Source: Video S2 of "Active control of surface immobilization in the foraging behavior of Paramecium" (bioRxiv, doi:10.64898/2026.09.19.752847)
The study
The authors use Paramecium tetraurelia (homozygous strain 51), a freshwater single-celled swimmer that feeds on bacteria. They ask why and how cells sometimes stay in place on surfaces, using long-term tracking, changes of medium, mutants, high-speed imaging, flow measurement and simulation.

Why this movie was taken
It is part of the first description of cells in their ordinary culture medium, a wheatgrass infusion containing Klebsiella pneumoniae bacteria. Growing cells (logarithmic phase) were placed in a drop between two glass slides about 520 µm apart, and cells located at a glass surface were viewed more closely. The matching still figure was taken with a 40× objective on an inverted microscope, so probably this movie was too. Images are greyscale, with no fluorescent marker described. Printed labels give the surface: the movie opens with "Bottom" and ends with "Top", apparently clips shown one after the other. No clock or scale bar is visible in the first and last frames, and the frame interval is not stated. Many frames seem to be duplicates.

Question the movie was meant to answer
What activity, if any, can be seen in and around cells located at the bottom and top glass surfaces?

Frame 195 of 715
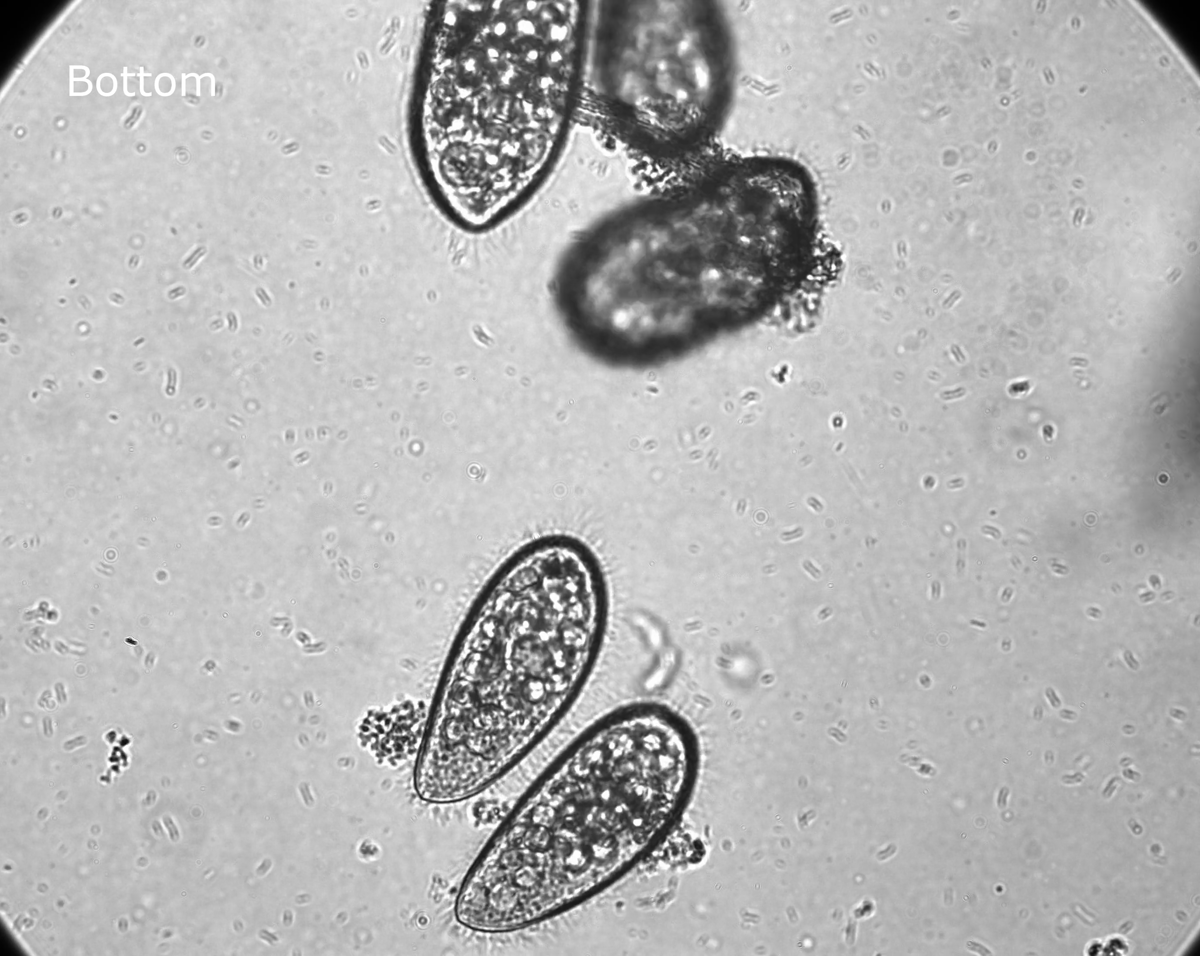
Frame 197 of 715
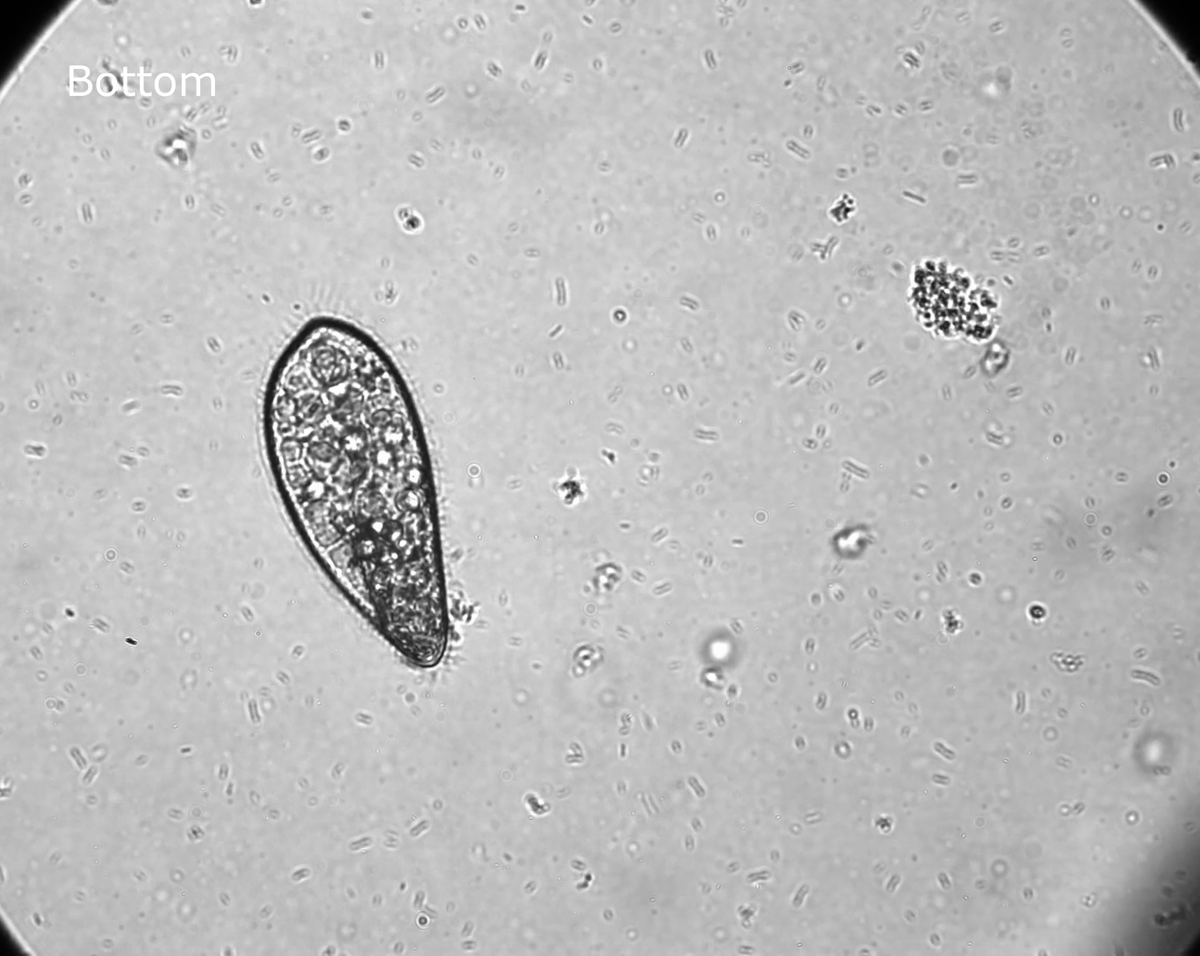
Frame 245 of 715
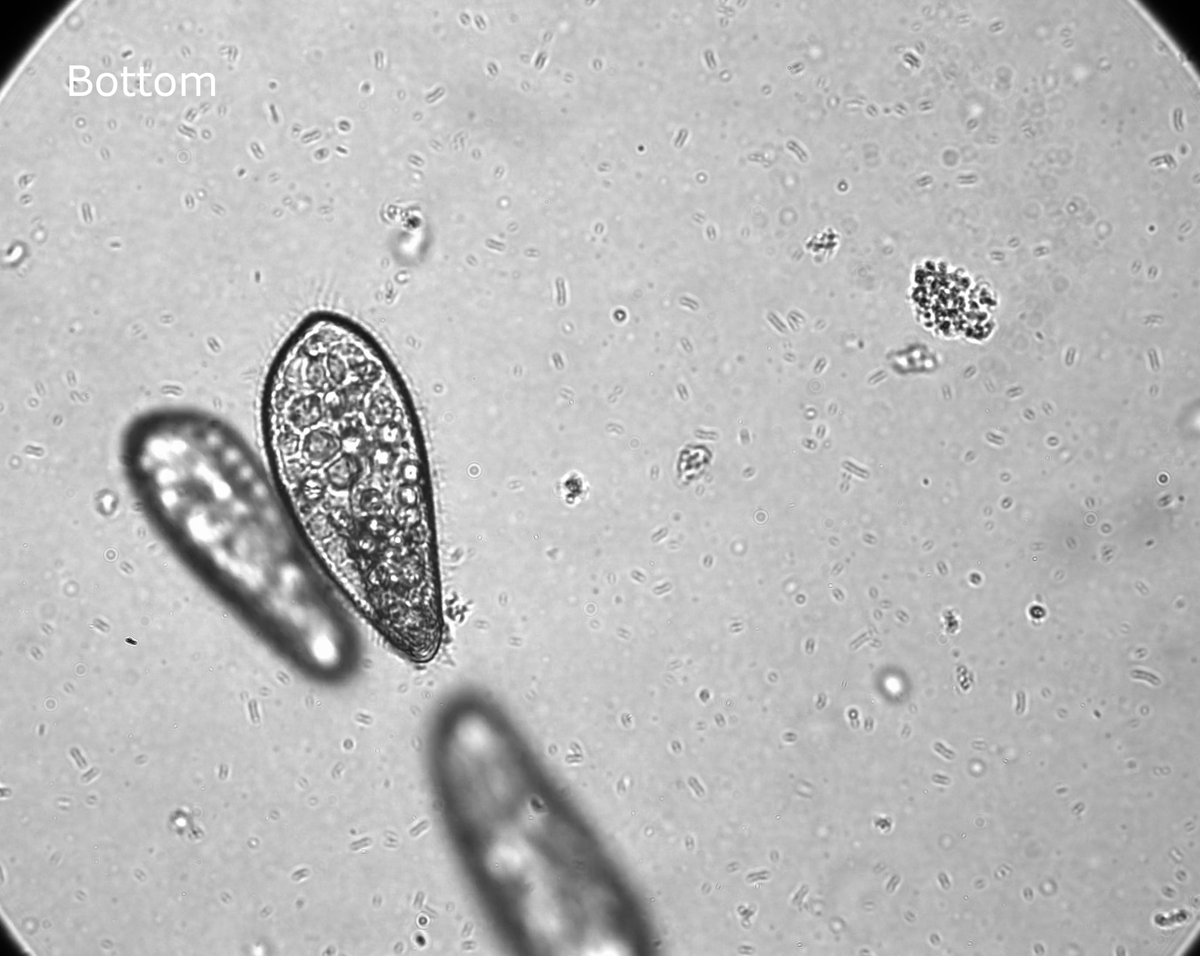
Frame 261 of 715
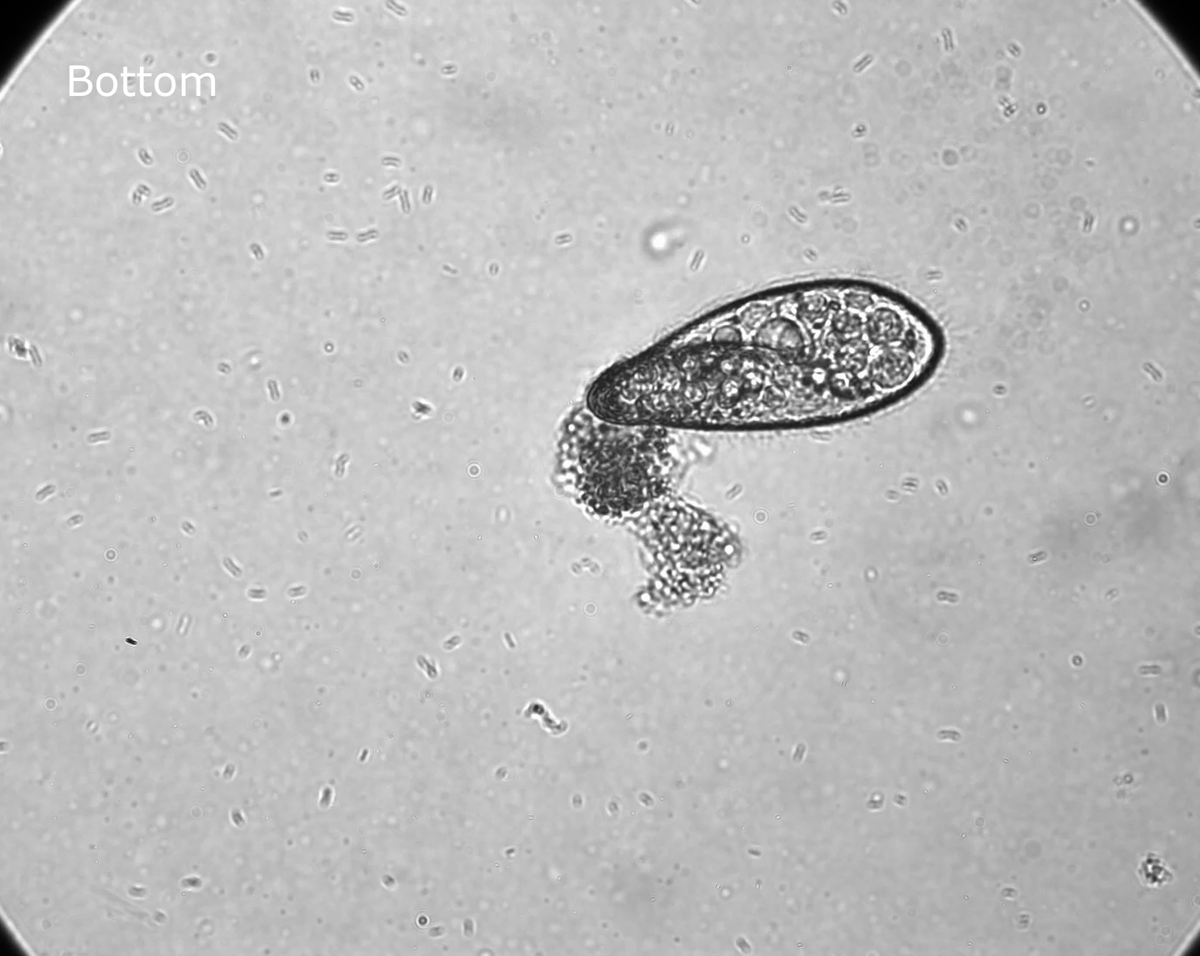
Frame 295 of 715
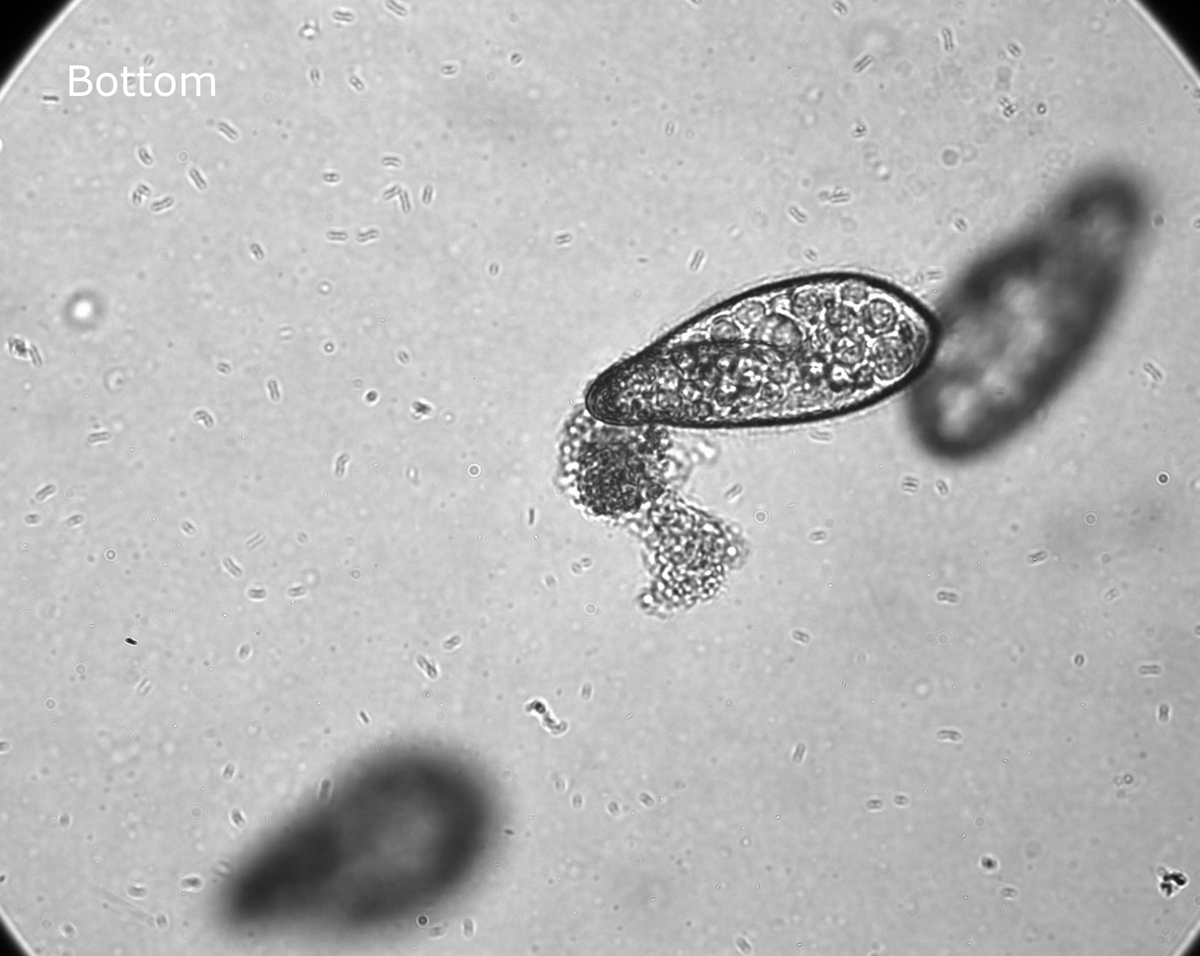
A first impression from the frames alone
A stationary cell keeps driving a whole-body front-to-back current. Seen: the cell keeps its place and heading while a defocused particle approaches from ahead, speeds up along the flank and slows behind the posterior; nearby rods stay fixed. The same course recurs around other held cells at the bottom (143-195, 327-368) and top (531-585, 587-651). Established: resting Paramecium in contact with a surface is classically described with quiet body cilia and only oral cilia beating strongly. Inference: body cilia are probably still beating in the forward direction and the thrust is resisted at the glass, so this is a pumping state rather than ciliary rest. Oral cilia alone could draw in water but would less readily carry particles along the flank and out behind.

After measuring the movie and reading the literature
Stationary Paramecium keeps driving a front-to-back current
In 7 of 7 measured Paramecium cells parked on glass, water was carried from front to back; the source paper already reports this current and attributes it mainly to mouth-groove cilia while many swimming cilia are stopped, and this movie alone cannot tell which cilia drive it.

First, the test that is missing: no one has mapped ciliary beating or velocity fields in the bacterial medium of this movie, and S2 cannot show which cilia beat. The cause in these particular cells is therefore inferred.

The current itself is real. A Paramecium resting on glass stays put, as do the bacteria lying on the glass, while suspended particles converge on its narrow front, speed up along the flank and leave behind the rear. The flagged particle goes from 14-16 to 34 pixels per step. Flow behind the cell was backward in at least 90% of steps in 7 of 7 measured cells, 4 bottom and 3 top. Shuffling frames removes almost all tracks.

The first reader's explanation, body cilia beating forward all round with thrust resisted at the glass, does not follow from it. The flanks are unequal in 3 of 3 bottom cells (ratios 0.45, 0.32, 0.17, intervals below 1), and the flagged particle runs on the slower side. More decisive is the paper's bead movie of spontaneously held cells, S8, where the authors infer strong inhibition of body cilia: the slower flank still flows backward in 3 of 3 cells. Their simulation with no body-cilia force also sends streamlines front to back on both sides. A current along the flank and behind is thus expected with little body-cilia drive.

The paper already reports this. For this very movie it notes a front-to-back flux 'especially near the oral groove'. In calcium-potassium solution it shows asymmetric flow in held cells, symmetric flow in glued swimmers, and many immobile dorsal cilia not touching the glass. These are the two outcomes the first reader said would refute the idea. The first reader was right that holding is an active pumping state; the pump is probably mainly oral.

Several measurements speak against a firm verdict from S2 alone. My flank ratio only weakly separates held from glued cells: at 0.6-0.9 body lengths 3 of 3 S8 and 0 of 3 S9 cells are clearly unequal, but medians overlap, and at 0.3-0.6 two of three S9 cells are unequal too while one S8 cell is not. In S2, 0 of 2 top cells are measurably unequal, with 4-11 tracks per side. The near flank on the fast side could not be tracked. I put mainly oral drive at about 80% for S2, and extra body-cilia drive peculiar to culture medium at about 8-10%. As a finding it is ordinary: seen, real and in the paper.

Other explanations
1) Whole-body pumping, thrust resisted at the glass (first reader). For: backward flow on both flanks; 0 of 2 top cells measurably unequal; unequal flanks also occur in some glued cells. Against: same flow in 3 of 3 S8 cells, oral-only simulation, immobile dorsal cilia. About 8%. 2) Partial inhibition, body cilia contributing more in culture medium than in calcium-potassium solution. Not excluded, untested. About 10%. 3) Drift or passing swimmers. Against: flow follows each cell's own heading in 7 of 7; most measured clips avoid passing swimmers, though a blurred one is at the corner in frames 197-199. About 1%. 4) Tracking artefact. Shuffled frames leave 0-4 tracks per region. About 1%.

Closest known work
Nearest: source preprint 10.64898/2026.09.19.752847, opened: same movie and current, opposite mechanism (body cilia inhibited, oral cilia active). Next: PMC6284593, passages opened: P. caudatum near glass, bead velocimetry, little flow between cell and glass because touching cilia stall; differs because the cells slide and the stall is by contact. PMC9946239, abstract only in search, not opened: velocimetry on immobilised cells, not spontaneous holding. Left as new: only flank-speed ratios for five S2 cells, which settle nothing on mechanism.

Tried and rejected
Two wider-search trackers for fast particles: the first gave nearly as many tracks in shuffled as real frames (19072 vs 17531); the second was contaminated by cell-edge motion and gave a spurious forward median (-0.051, n=112) on one flank of clip 197-241. An earlier run returned nothing. Within 0.2-0.4 BL S2 results are inconsistent: in clip 197-241 the sides swap (0.0457 vs 0.0035) and in clips 1-45 and 265-281 one side is 0; not used. Small shuffled samples can look directional (81% ahead, n=21, clip 265-281; 100% far field, n=22, clip 327-337). Frame-difference maps of beating were dominated by rocking and vacuoles. Groove handedness not used: S8 appears mirrored relative to Fig. 5A. Clip 143-195 not measured; 327-337 and 593-605 gave few tracks.

